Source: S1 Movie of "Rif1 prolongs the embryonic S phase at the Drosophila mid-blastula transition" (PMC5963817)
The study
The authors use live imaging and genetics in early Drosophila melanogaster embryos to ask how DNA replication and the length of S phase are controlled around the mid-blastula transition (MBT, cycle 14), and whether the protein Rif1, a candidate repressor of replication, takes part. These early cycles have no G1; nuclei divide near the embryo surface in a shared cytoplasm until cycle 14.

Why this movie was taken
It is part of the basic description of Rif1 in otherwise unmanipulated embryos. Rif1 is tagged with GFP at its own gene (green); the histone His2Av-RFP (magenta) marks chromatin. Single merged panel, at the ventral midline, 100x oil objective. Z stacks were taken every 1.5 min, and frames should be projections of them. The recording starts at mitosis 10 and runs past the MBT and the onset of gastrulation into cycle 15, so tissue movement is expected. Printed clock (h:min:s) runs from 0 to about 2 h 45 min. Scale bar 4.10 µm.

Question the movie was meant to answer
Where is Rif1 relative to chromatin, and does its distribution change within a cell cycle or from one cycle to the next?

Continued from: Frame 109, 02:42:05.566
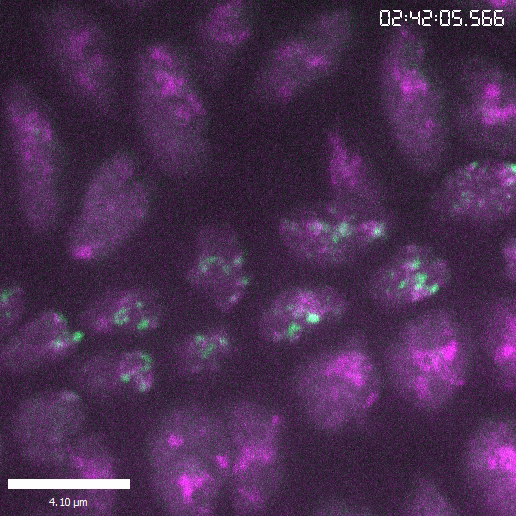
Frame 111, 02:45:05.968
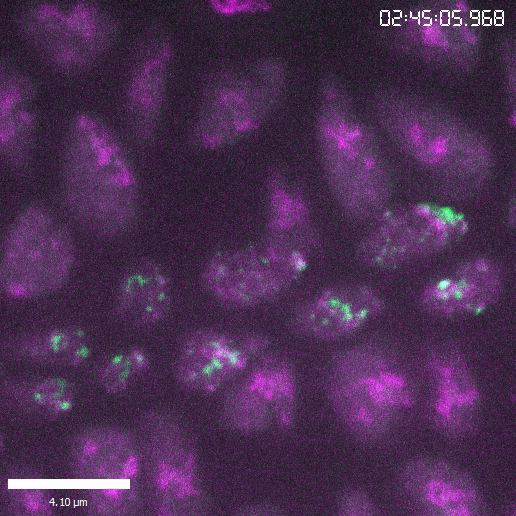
Cycle 15 daughters still hold Rif1 on selected chromatin blocks some 12–21 min after their divisions, which ran from about 2:24 to 2:33, longer than cycle 13 nuclei kept theirs. The slower release of the MBT cycle thus seems to carry over, consistent with satellites again replicating late. Most foci keep recognisable patterns for 3 min. One nucleus, however, loses most of a row of foci within 90 s, leaving one at its end and faint specks. This may be individual release, though rotation or a change of depth could hide foci. A nucleus moving fully into view carries a bright Rif1 cap, so neighbours differ in stage or organisation.

Daughters and flanking cells all move about 2–3.5 µm in much the same direction, roughly along the midline row, probably with germ-band extension. Flanking nuclei still lack foci, as expected in G2. A compact, Rif1-free histone mass cut by the field edge could be mitotic chromosomes.

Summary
Rif1 repeatedly binds chromatin after mitosis and leaves before the next, and its residence lengthens at the MBT. Metaphase chromosomes show almost none (24:05, 43:35); a weak signal covers anaphase sets (0:00, 12:00, 25:35, barely at 45:05). As nuclei re-form, Rif1 rises strongly within about 90 s (1:30, 27:06, 46:35) while cytoplasmic GFP falls, probably through import of a dispersed pool. It then resolves into foci, probably on pericentric satellites. Foci clear about 3 min after small, bright nuclei in cycle 11, 4.5 min in cycle 12 and 6–9 min after loading in cycle 13. In cycle 14, major foci hold steady for about 50 min and persist beyond an hour, weakening from about 1:36, as ventral nuclei leave the imaged depth (1:43–1:51) and flanking cells close over the gap. Foci are then lost nucleus by nucleus, mostly between 2:03 and 2:21. Cells near the midline pass through mitosis 14 between about 2:19 and 2:33, and their daughters reload Rif1; undivided flanking nuclei lack foci. The pattern suits a replication repressor released by rising S-phase kinase activity, but neither replication nor kinase activity is shown. Sizes follow the printed bar, which probably understates them about twofold.

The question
The movie answers clearly that Rif1's distribution changes both within and between cycles. Metaphase chromosomes lack visible Rif1 (24:05, 43:35), and anaphase sets carry only a little (0:00, 25:35, 45:05). Early interphase chromatin binds it broadly (27:06, 46:35), then in foci that fade quickly in cycle 13 (31:35–36:06) but persist in cycle 14 (54:05–2:03). Rif1 disappears before mitosis 14 and returns in cycle 15 (2:10–2:45).

It answers only partly which chromatin Rif1 occupies. Foci often overlap or lie beside His2Av-rich regions, but satellites are unlabelled and projections can create overlap. Whether release precedes replication, or Rif1 delays it, is untested here; other work reports that each Rif1 hub disperses just before its satellite replicates (PMC9245680). Cells leaving the imaged depth also limit tracking through cycle 14.

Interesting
1. Cycle 14 nuclei lose foci unevenly: minor foci vanish beside bright ones, and neighbouring nuclei clear at different times (1:15, 2:10–2:28). Each satellite may have its own release threshold, with local cell-cycle control on top. I am confident of the asynchrony, less of its cause. Labelling individual satellites together with PCNA would test this.

2. One edge nucleus in cycle 13 still held a bright focus at 39:06, after nearly all the others had cleared by 36:06, and was misshapen and uncondensed at 40:35. It may have had delayed replication or DNA damage despite the shared cytoplasm. This is one nucleus, leaving the field, so confidence is low; many embryos with PCNA and a damage marker would show whether retention tracks slow replication.

3. Cycle 15 daughters gather Rif1 into a cap facing away from the sister, then several foci (2:24–2:45). Inherited centromere clustering could place it, perhaps letting satellites share local regulation. The polarity is clear, its function a guess. Centromere labelling and disrupting clustering would test it.

